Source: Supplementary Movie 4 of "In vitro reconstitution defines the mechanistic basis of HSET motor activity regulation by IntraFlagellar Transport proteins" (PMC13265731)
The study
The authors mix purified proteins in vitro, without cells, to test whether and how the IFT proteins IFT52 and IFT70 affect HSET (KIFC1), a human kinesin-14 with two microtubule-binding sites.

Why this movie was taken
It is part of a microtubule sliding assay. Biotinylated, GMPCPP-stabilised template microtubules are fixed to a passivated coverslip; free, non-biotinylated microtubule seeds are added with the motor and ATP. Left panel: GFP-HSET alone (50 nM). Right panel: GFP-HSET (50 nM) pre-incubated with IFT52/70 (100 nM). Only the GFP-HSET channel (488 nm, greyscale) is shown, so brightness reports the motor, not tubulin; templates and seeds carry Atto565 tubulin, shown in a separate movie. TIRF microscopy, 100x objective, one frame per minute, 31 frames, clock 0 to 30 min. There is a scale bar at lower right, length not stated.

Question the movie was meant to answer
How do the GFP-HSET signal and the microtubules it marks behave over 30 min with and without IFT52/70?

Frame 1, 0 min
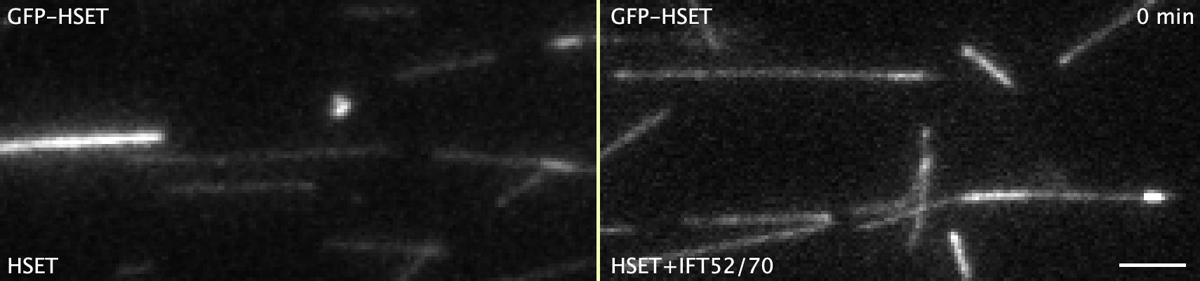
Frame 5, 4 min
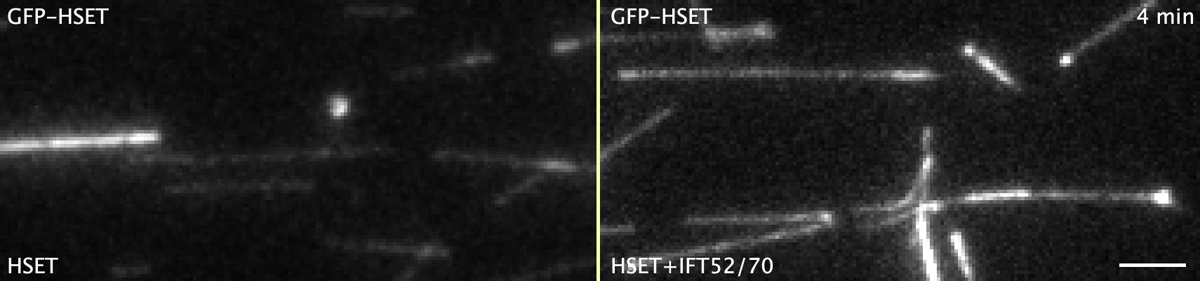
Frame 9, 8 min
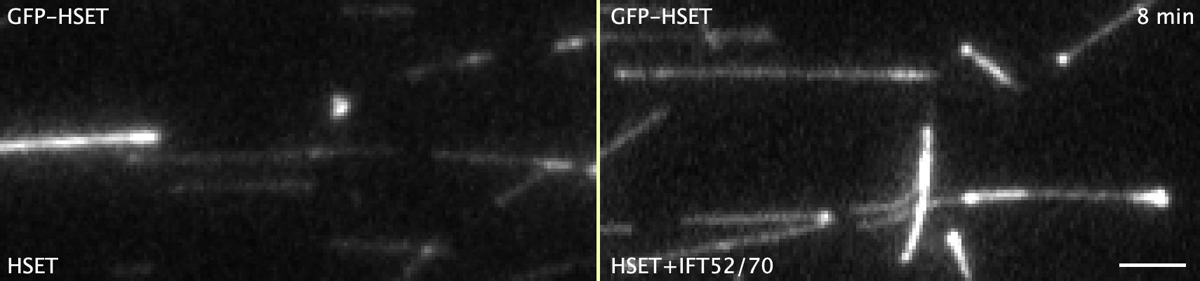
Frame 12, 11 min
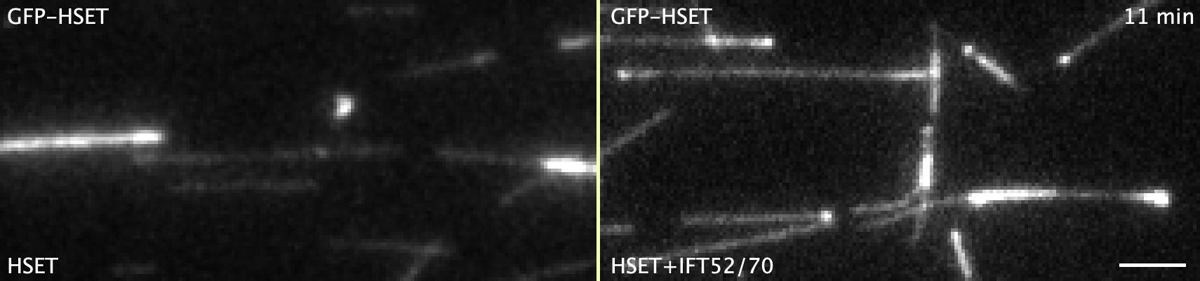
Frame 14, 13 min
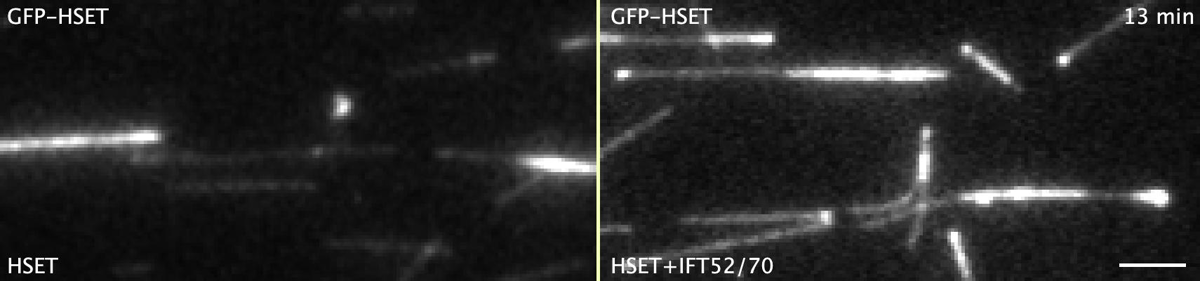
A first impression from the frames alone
Persistent HSET spots at single filament ends are common with IFT52/70 and nearly absent with HSET alone. With IFT52/70, several filaments carry a compact HSET spot at one end and not the other, and most spots stay in place for many minutes. In the HSET-alone field most filaments stay evenly and weakly decorated for 30 min. Kinesin-14 walks toward minus ends, but a visible spot also needs clustering or retention there. IFT52/70 might make HSET more processive or more clustered, or slow its release at the end. This would be an effect on motor retention, separate from sliding speed. Display scaling, short seeds sitting at ends and the single field per mixture could also explain the difference.

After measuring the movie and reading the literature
IFT52/70 makes HSET pile up at minus ends
With the cilium proteins IFT52/70, the motor HSET forms lasting bright spots at 4 of 11 measured microtubule ends in one field, against 0 of 12 seed-free ends with HSET alone; tubulin clouds some of these spots, and the source paper already measures and reports this minus-end pile-up in over 100 events per condition.

HSET is a kinesin-14: it walks towards microtubule minus ends, poorly alone and well in clusters. The first reader saw compact motor spots at single filament ends with IFT52/70 and almost none with HSET alone.

What cannot be tested here comes first. The movie has no IFT channel, no polarity marker, one field per mixture and one frame per minute, so cause, and arrival versus release, are open. Three of the four spots also carry some tubulin.

What is seen: with IFT52/70, 4 of 11 measured ends have an end/lattice HSET ratio of 1.92-3.71, above 1.6 in every frame of their windows (interior 95th percentile below 1.5); the other seven are 0.81-1.10. With HSET alone, 0 of 12 seed-free ends are spotted (0.70-1.32). Two further HSET-alone ends look spotted but have matching or larger tubulin excess, and keeping them makes it 2 of 14 and removes significance (p by hand). Linear display scaling cancels in ratios.

What goes against a clean reading: frame by frame, the upright spot strengthens exactly when tubulin does, the apex has extra tubulin and two ends throughout, and the diagonal is low in tubulin only in frames 1-2. HSET/tubulin ratios overlap between mixtures. The oblique rod is a seed. Only the upper-left end is a motor spot without tubulin excess over an extended window (frames 1-11).

Polarity is inferred. Both seeds tracked on spotted templates (2 of 2, upper and diagonal) slide towards the spot, and the upright bundle seems to as well, though edge tracking failed there. Kinesin-14 slides seeds to template minus ends, so these are probably minus ends. With HSET alone, the end a seed slides to has ratio 1.00 before arrival.

The paper supplies the proof this field lacks. Fig. 3 shows particles staying at ends, Kip2 marking of the opposite end, and a minus-end peak of 2.34 with IFT52/70 against 1.38 without (N=115 and 111). Figs 1 and 2 show more processive and larger particles, and the Fig. 5 model includes minus-end accumulation. The Fig. 4a sliding kymograph has the persistent end line, and Supplementary Fig. 2b shows these spots unmarked. Norris and colleagues showed earlier that clustered HSET dwells at minus ends.

What is left is small: at 50 nM, end spots stay visible for many minutes beside sliding, where a legend calls decoration even. The observation is partly confirmed, its reading is supported mainly by the paper, and it is already in print.

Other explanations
1. Seeds or other tubulin at ends: contributes at 3 of 4 spotted ends for part or all of the movie; excluded for the upper-left end in frames 1-11; fits both HSET-alone end spots. As a full explanation of the panel difference about 10%.
2. Tubulin brought in with HSET clusters, as Norris showed with soluble tubulin: could explain tubulin rising at the diagonal and upright ends; untested here, about 10% as a contributor. Simple GFP bleed-through does not fit the upper-left end (HSET 1.9, tubulin 1.1).
3. Display scaling: lattice is about 2-3 times dimmer in the HSET-alone panel as displayed, but within-filament ratios cancel linear scaling; non-linear scaling is not testable. About 3%.
4. Chance of one field: real here (p about 0.04 to 0.2 depending on filtering); the paper's larger N removes it for the general effect.
5. Plus-end spots: against 2 of 2 tracked seeds and Kip2 marking; about 2%.

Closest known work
Nearest is PMC13265731 (source, opened): same proteins and same minus-end accumulation, quantified; differs in concentration (5 v 50 nM) and time (2 v 30 min).
PMC6037785 (Norris 2018, opened by passage): HSET clustered by tubulin or quantum dots is processive and dwells at minus ends; full-length HSET dwells about 37 s against 7 s without tail. Different clustering agent, seconds rather than minutes.
PMC7271317 (title and abstract opening only): IFT proteins bind HSET and promote centrosome clustering in cells.
PMC5992172 (title and abstract opening only): Ncd tail anchorage and sliding.
Left as new: only the minutes-long visibility of end spots at 50 nM beside sliding.

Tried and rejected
Box percentile at end coordinates: unreliable at seeds and short lattices; replaced by line profiles with an interior null. HSET/tubulin ratio: does not separate the two mixtures, reported as counting against. My earlier statement that the diagonal spot precedes tubulin was too broad: it holds for frames 1-2 only. Upright bundle edge tracking failed. Lower and top-left templates with IFT52/70: their destination ends hold seeds, so they cannot test the spot-destination link. Growth of spots not claimed (lattice rises too, clipping). Movies 1-3: too few ends.

